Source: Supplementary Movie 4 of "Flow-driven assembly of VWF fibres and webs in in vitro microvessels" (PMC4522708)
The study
The authors build microvessels in collagen gel, line them with human umbilical vein endothelial cells, stimulate the cells to secrete VWF, and test how vessel shape, flow, platelets and the VWF-cutting enzyme ADAMTS13 affect it.

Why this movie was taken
It is one of a set comparing blood treatments. The vessel network was stimulated (phorbol myristate acetate in the methods), then perfused with reconstituted human whole blood containing antibodies against both ADAMTS13 (A10) and GPIbα (AK2), the platelet receptor subunit that binds VWF. Magenta is CD41a antibody on platelets; no separate VWF colour is evident in the frames supplied. Single panel, live fluorescence, apparently part of a grid vessel; in the matching figure flow runs from top left to bottom right. The methods give 1-5 frames per second for recording, but this movie's interval, duration and scale are not stated.

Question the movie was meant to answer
How much do platelets adhere in the stimulated vessel, where and over what time, when both ADAMTS13 and GPIbα are blocked?

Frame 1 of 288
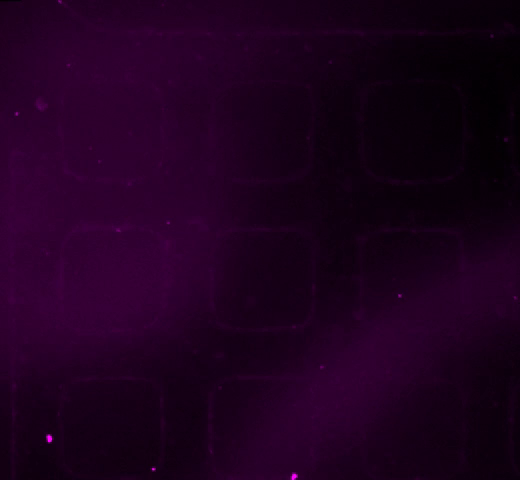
This is a small artificial vascular bed: human endothelial cells line a grid of channels that run around rounded-square islands of collagen gel. Stimulated with phorbol ester, endothelial cells empty their Weibel-Palade bodies and release ultralarge VWF, which flow can stretch and bundle into strands anchored to the vessel surface. Platelets normally catch on VWF through GPIbα, whose fast on-off bonds work under shear, and then hold on more firmly through integrin αIIbβ3, while plasma ADAMTS13 cuts stretched VWF and clears it. Here A10 should leave the VWF uncut, while AK2 removes the platelets' main grip on it. The test is whether intact VWF can still gather platelets, perhaps through αIIbβ3, the integrin whose αIIb subunit CD41a antibody marks.

At this point the vessel is almost free of adherent platelets. The CD41a signal is limited to scattered specks and two or three brighter spots, which may be single platelets, small clumps or debris, and one frame cannot show whether they are attached. No platelet-decorated strands span the channels. The walls around the islands are only faintly outlined, probably by background label or autofluorescence. The broad haze crosses channels and collagen alike, so it does not report adhesion. Whether blood has already filled the network is unclear.

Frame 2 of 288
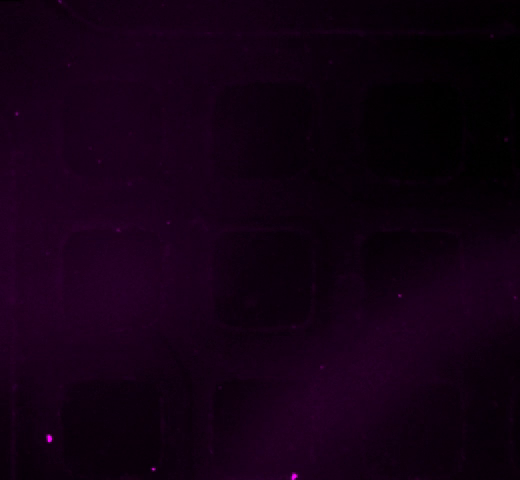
Blood has probably just entered the network. The channels now look slightly brighter than the neighbouring collagen islands, where before the two were nearly equal, and thin dark lines have appeared inside the lumen, curving past the corner of the central island and round the turn into a lower side channel. Lines that bend with the channels are probably streams of incoming cells, with red cells blocking background light as they follow the flow. Platelets carrying CD41a antibody, along with any unbound antibody in the plasma, would give the lumen its weak, smooth glow. Absorption by red cells could also explain why the overall haze and the wall outlines dimmed. A drop in exposure or bleaching could dim everything, but would not by itself draw curved lines along the flow.

Platelets have not visibly begun to accumulate. Nearly all the specks keep their positions, so they are fixed and were there before this change; a few lie over collagen islands, outside the lumen, and are therefore probably debris. One soft, round body in the channel near the upstream corner is gone, either washed away or hidden by blood. No strands or new clusters mark the endothelium, but one frame step is too short to judge the double blockade.

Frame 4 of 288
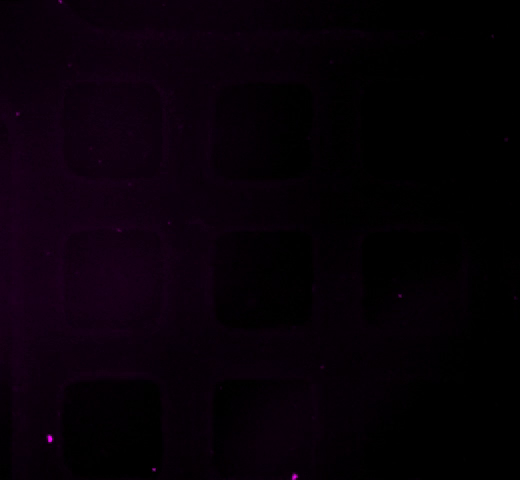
Blood is probably replacing more of the clear fluid in the network, but platelets are not yet sticking. The haze has fallen a second time in a single step, since frame 3 only repeats frame 2, and it fell most in the downstream half. Around several islands the lumen now stands out more clearly as a weak, smooth glow against darker collagen, as expected if labelled platelets and free antibody are flowing past too fast to resolve. The dark curved lines of the previous image are gone, which fits streams that have broadened and mixed until the channels are filled. Incoming red cells could absorb and scatter the background light. However, the haze also vanished over collagen, where no blood flows, and a fixed speck lying over collagen dimmed too, so a change in illumination or focus probably contributes.

The fixed specks persist in nearly the same places, and no new clusters or platelet-decorated strands appear along the endothelium. It is still too early to credit AK2 with this lack of adhesion.

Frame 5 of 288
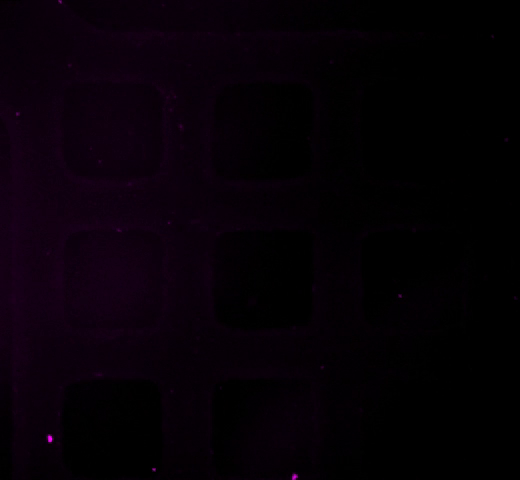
The first candidate platelet captures appear, few and faint. In the channel just downstream of the first upstream island, beside that island's corner, a small group of CD41a-positive specks has come up where the previous frame showed only a trace. A few other weak dots lie along or near island walls farther on. If these are platelets touching the endothelium, some contact occurs despite AK2, perhaps through incomplete GPIbα block, or through αIIbβ3 binding VWF or fibrinogen. In other flow systems αIIbβ3 captures platelets poorly at high shear without GPIbα to slow them first, so locally slower flow near a corner could help. They could equally be platelets or small clumps caught in passing; only persistence in place would show adhesion.

The faint curved mark near the channel crossing below is still where it was in frame 1, before blood arrived, so it is a fixed feature and not a captured platelet. The older specks also stay put, and no strands have formed.

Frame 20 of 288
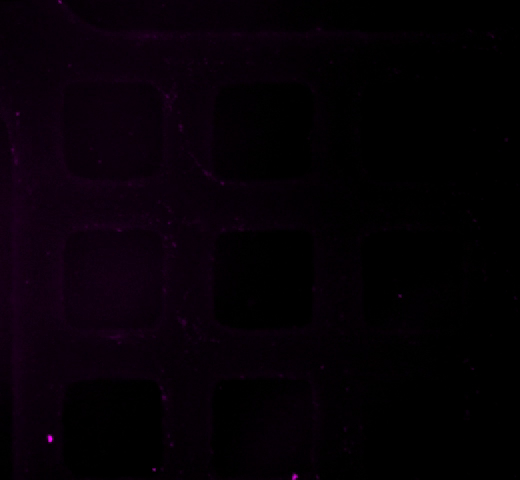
Platelets are now adhering despite both antibodies, and some line up along what is probably an uncut VWF strand. From the corner of the first upstream island, a beaded CD41a-positive line crosses the channel obliquely downstream to the lower corner of the next island. Its two ends were occupied first: the corner specks and one bead near them by frame 5, then a short row at the downstream corner by about frames 7 to 9. Beads afterwards extended back upstream from that row to close the gap. Platelets therefore probably settled along a strand already anchored at both ends, though with VWF unlabelled the strand could also have been lengthening or bundling.

The corner specks have persisted, which supports real capture. Similar specks have gathered at corners and along walls in the lower rows, where branching flow may stretch VWF and slow platelets locally. Attachment was faster in this interval than the first handful suggested, so AK2 does not abolish adhesion here. Over other cultured endothelium, blocking the VWF A1 domain that GPIbα binds prevented platelet strings completely [PMC11797557], so some unblocked GPIbα is a serious candidate beside αIIbβ3. The deposits remain sparse.

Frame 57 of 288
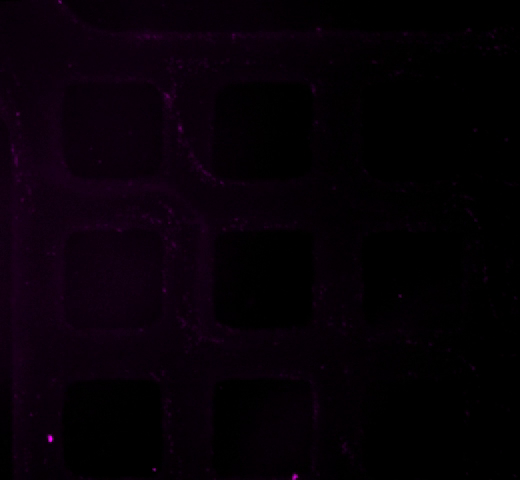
Platelets keep accumulating under the double blockade, mostly by filling in sites already in use and seeding new ones rather than building large aggregates. Along the probable VWF strand, the main beads hold their positions while CD41a-positive spots fill the gaps, most densely toward its downstream end, so the strand is stably anchored and its platelets are firmly held. One row below, scattered platelets trace a similar corner-to-corner path, and small deposits now appear farther downstream too. This repetition suggests that the branching flow sets where VWF is stretched or platelets slow, though unlabelled VWF leaves that inferred.

A smooth glow briefly followed the channels in steps around the central island near frame 31 and was gone by the next image; a fainter one is passing now. These are probably labelled platelets or small clumps blurred in transit, marking flow paths rather than adhesion.

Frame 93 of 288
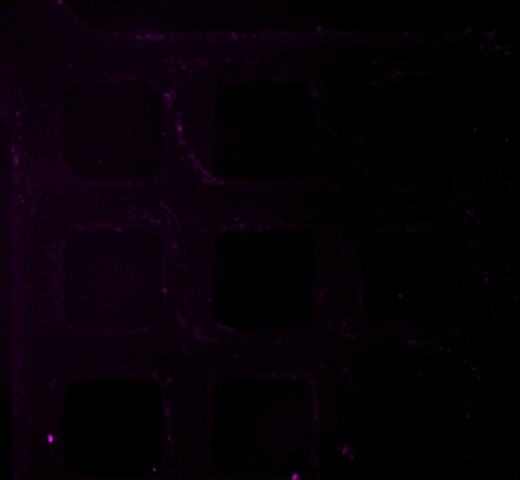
Platelets are still adding slowly to the same flow-aligned sites, and a second strand-like path is becoming clear. At the corner of the island just below the first upstream one, scattered CD41a-positive dots have joined into a short arc that curves round the turn into the side channel, apparent by about frame 75 and persisting since. The original strand keeps its course while its downstream half fills towards a continuous line. A looser row of dots also curves through a far downstream junction. Uncut VWF, pulled out where flow turns and anchored at the walls, would explain these repeated arcs, although platelets following slow-flow boundaries along the endothelium could look similar.

The deposits remain thin lines and small clusters, so platelets are binding the surface or strand more than recruiting one another into large aggregates. The glow passing at frame 57 was gone by the next sampled frame, supporting transit rather than adhesion.

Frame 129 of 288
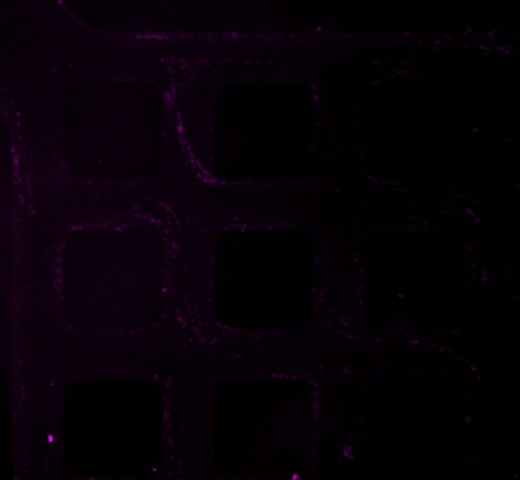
Platelets are now widening the original strand as well as filling its gaps. Its downstream half has become a denser band that in places looks like two close parallel rows, while its brightest bead and course stay put. A second VWF fibre bundling alongside the first, or platelets lining both sides of one thick bundle, would explain this. Along the strand the gain is gradual.

Platelets also coat more of the vessel wall, and here one addition is sudden. On the wall of the island below that faces upstream, a row of separate CD41a-positive dots appears in a single step at frame 98, together with a bright spot at the adjoining corner, and all of it persists. Deposits on neighbouring walls and strands do not jump at that moment, so a focus change is unlikely. Single platelets arriving at random would not fill a line at once; more probably a fibre already carrying platelets was laid against the wall by the flow, or a string of them was caught from upstream. The outer wall beside the first island gained dots too, more gradually.

Even so, no large aggregates form, so platelet-platelet recruitment remains weak under these conditions.

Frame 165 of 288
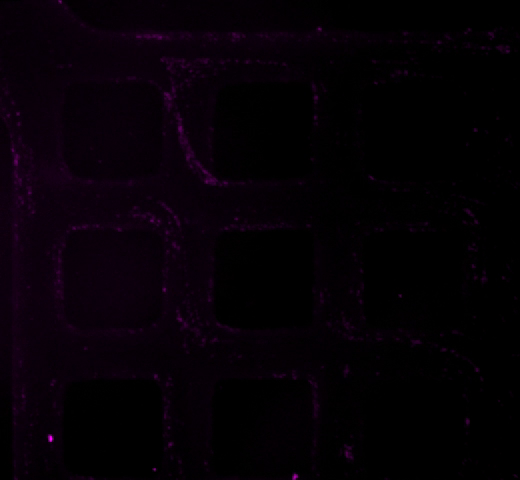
Platelets continue to attach, somewhat more slowly than before: the deposited CD41a signal grows by about a sixth in this interval, and new spots still outnumber lost ones. The double blockade therefore slows adhesion without stopping it. The arcs beside the lower upstream island keep nearly the same pattern of dots while gaining a few, which means most of those platelets withstand the flow. Such firm hold is what αIIbβ3 would be expected to provide, although this movie cannot identify the receptor.

The clearest gains are a beaded line lengthening downstream from the top of the original strand, along the upper channel, and more dots on the downstream wall of the second island; signal at each rises by more than half. Platelets may be decorating another VWF fibre drawn out by that branch's flow, or VWF already lying on the endothelium. The original strand gains much less, and its paired rows are harder to separate near its downstream anchor, but that difference is close to frame-to-frame variation. Fewer free sites on the older strand, with fresh capture moving to less occupied VWF, could explain this shift.

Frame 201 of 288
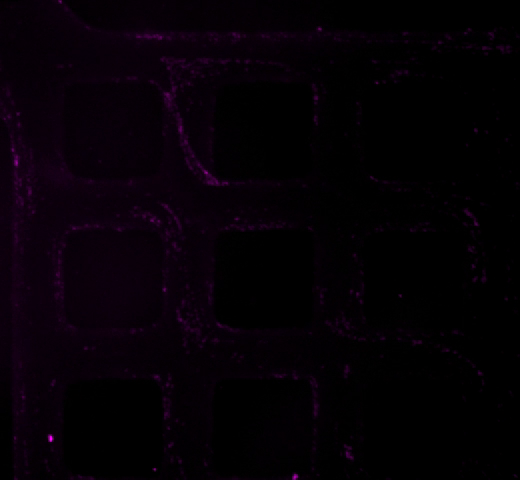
Platelets are still accumulating, at about two thirds of the rate seen around frames 57 to 129: the deposited CD41a signal rises by roughly an eighth. In the side channel beside the lower upstream island, dots gradually fill a loose patch near the downstream turn. The outer wall beside the first island gains, and so does the deposit curving round the outer corner of the far island in the middle row. Platelets may be finding remaining VWF where flow turns or slows, whereas the upstream wall rows change less.

Attachment is not necessarily permanent. Far downstream, a bright spot on an island wall, probably a small platelet cluster, had been creeping along the wall for a long time. At frame 191 it begins to slide, speeds up over the next few images and is gone by frame 199, while its neighbours stay. The flow thus pulled a cluster free, as expected if its bonds or the VWF beneath it gave way progressively.

The original strand's paired rows are distinguishable again near its downstream anchor, so their apparent merging at frame 165 was probably a focus effect. The strand's unchanged course is consistent with uncut, firmly anchored VWF, but cannot prove that ADAMTS13 inhibition preserves it.

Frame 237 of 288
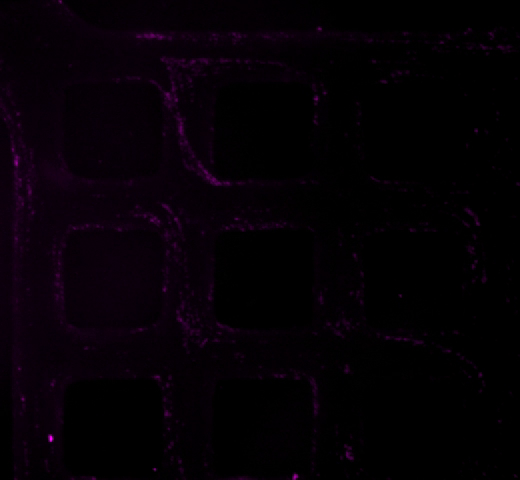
A probable VWF strand lets go at one end in this interval, carrying its platelets with it. In the far downstream row, a beaded line ran from the junction patch to the outer corner beyond. At frame 209 its upstream end parts from the patch within one image and draws back downstream, and at frame 220 it draws back again, by nearly half an island's width in all. The beads are not lost: they bunch into a bright, short row on the remaining stretch, and the total CD41a signal there stays about the same through the first recoil and rises slightly with the second. Platelets stuck separately to the endothelium could not move together like this, so they must share a fibre, and uncut VWF is the best candidate. The fibre may have slipped its anchor or broken under flow; with A10 present, cutting by ADAMTS13 is less likely but not excluded.

The original strand keeps both anchor sites, but its second row seems to loosen: from about frame 211 its lower part bends to join the main line partway along. This favours two neighbouring fibres over platelets lining one thick bundle.

Elsewhere platelets still add, raising the deposited signal by about a tenth, mostly in the side-channel patch beside the lower upstream island and along the upper channel. No large aggregates form.

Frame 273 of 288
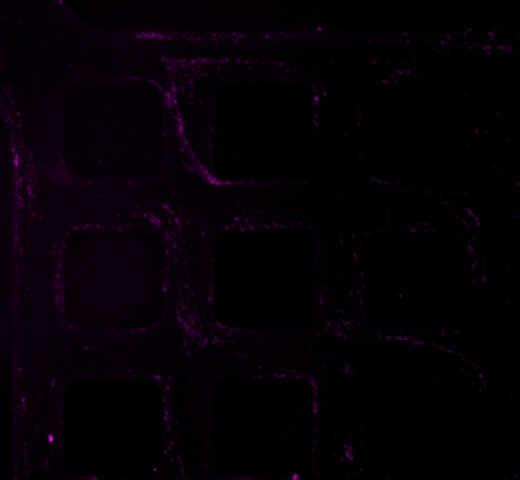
Platelets continue to attach at a steady pace, adding about a tenth to the deposited CD41a signal over this interval, so adhesion has not reached a plateau. In the side channel beside the lower upstream island, separate dots fill in gradually and now reach towards the lower corner of the next island. This repeats the corner-to-corner geometry of the original strand one row above, so the same branching flow probably stretches VWF or slows platelets at both sites.

The original strand holds its course and anchors and brightens again, most of all toward its downstream end, where platelets now form an almost continuous line. The wall-lining rows and upstream arcs gain only a little. Platelets are therefore mostly well retained, with new capture exceeding loss. The far downstream row, shortened when its upstream end let go, stays in its new position and does not return to the junction, so that release was lasting; it too gains some platelets.

Even this late, platelets remain as lines and scattered dots rather than bulky aggregates. The double blockade permits stable but sparse adhesion here; judging how much AK2 reduced it needs the comparison movies.

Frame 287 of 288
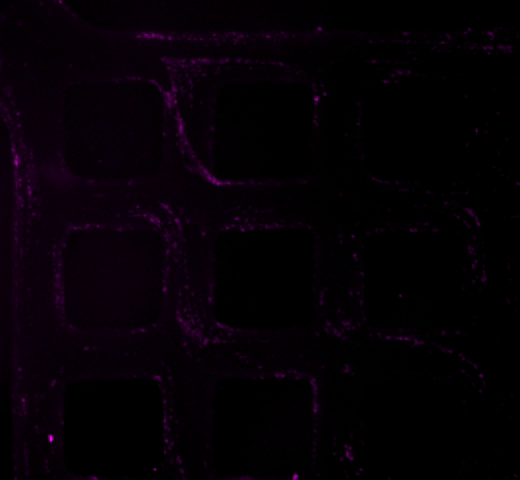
Platelet deposition is still creeping upward at the end, with small gains shared among the outer wall, the far downstream row and the wall-lining rows, so no true steady state has been reached. The original strand and the upstream arcs keep their positions. In the side channel below the strand, CD41a-positive dots form loose, roughly parallel rows converging on the turn. Such rows would fit several fine VWF fibres drawn out by the same flow, though platelets on VWF spread over the endothelium could look similar. One row lower, a few deposits along an island wall slip a short way downstream around frames 276 to 280, so the flow still shifts some of them.

Over the whole movie, platelets attached fastest in the first 20 frames, filled flow-aligned sites at a fairly even rate to about frame 130, then kept adding at roughly two thirds of that rate; the deposited signal still grew by over two fifths after frame 165. Blocking GPIbα and ADAMTS13 together therefore leaves adhesion that is sparse, mostly firm and slowly growing, without bulky aggregates. αIIbβ3 is a plausible hold, but the movie does not test it or show how much each antibody contributes.

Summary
Phorbol ester makes endothelial cells release VWF, which flow can stretch into strands anchored to the vessel wall. Platelets normally catch on VWF through GPIbα, then hold through integrin αIIbβ3, while ADAMTS13 trims the strands. Here A10 should spare the VWF and AK2 should remove the platelets' main grip. No real times are given and about a third of frames repeat the one before, so I use frame numbers.

At frame 1 the network held only fixed specks, some probably debris. Blood probably entered over frames 2–5, first as dark streams following the channels, and the first candidate captures appeared at frame 5. By frame 20 platelets beaded a line crossing the channel between the first two islands, probably an anchored VWF strand. Through frames 57–129 they filled that line, added arcs at turns and lined several walls, including one row that arrived in a single step at frame 98. Later gain was slower but never stopped. One cluster slid off downstream at frames 191–198, and at frames 209 and 220 a far strand released its upstream end and drew back with its platelets. No bulky aggregates formed.

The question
Platelets adhere sparsely and mostly firmly under the double blockade. They appear from about frame 5, are clear by frame 20 and keep adding to the end: the deposited signal grows by about 43% after frame 165, at roughly two thirds of the rate of frames 57–129. They sit on a probable strand between the first two islands, in arcs at channel turns, and along island and outer walls (frames 93, 201 and 287).

The movie answers where and in what order clearly, and how much only relatively, because scale and frame interval are missing and spots are not countable as single platelets. The companion movies help. With A10 alone, thick bands fill most channels and bright deposits cover about a third of the field at the end, against 1–2% here; with AK2 alone, scattered spots appear without long beaded lines. AK2 thus seems to remove most of the build-up, and A10 seems to let some strands persist. Each is one vessel, and brightness settings may differ.

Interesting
1. Platelets repeat an oblique corner-to-corner path in successive side channels (frames 93–287). Branching flow may stretch VWF or create slow-flow boundaries there. I am confident of the repetition, less so of the cause. Label VWF, map flow with beads, and reverse the flow: the paths should shift to mirror positions if flow sets them.

2. Platelets keep arriving but do not pile up. Capture without GPIbα may be inefficient, accessible VWF limited, or platelets too weakly activated to recruit others. The slow growth is certain, the reason is not. Over other cultured endothelium, blocking the VWF A1 domain abolished platelet strings [PMC11797557], so residual GPIbα binding may feed these lines. Titrate AK2, add an αIIbβ3 blocker to test the hold, and add ADP or a thrombin-receptor agonist to test activation.

3. The far strand's beads moved together when it let go (frames 209 and 220), which is the best evidence here that platelets sit on a shared fibre. Whether it slipped its anchor, broke, or was cut is unknown. The original strand's two close rows (frame 129) also partly separated after frame 211, suggesting two fibres, though I am only moderately sure. Confocal imaging of labelled VWF would show both, and adding active ADAMTS13 with A10 omitted would test whether the strands are cleavable VWF.

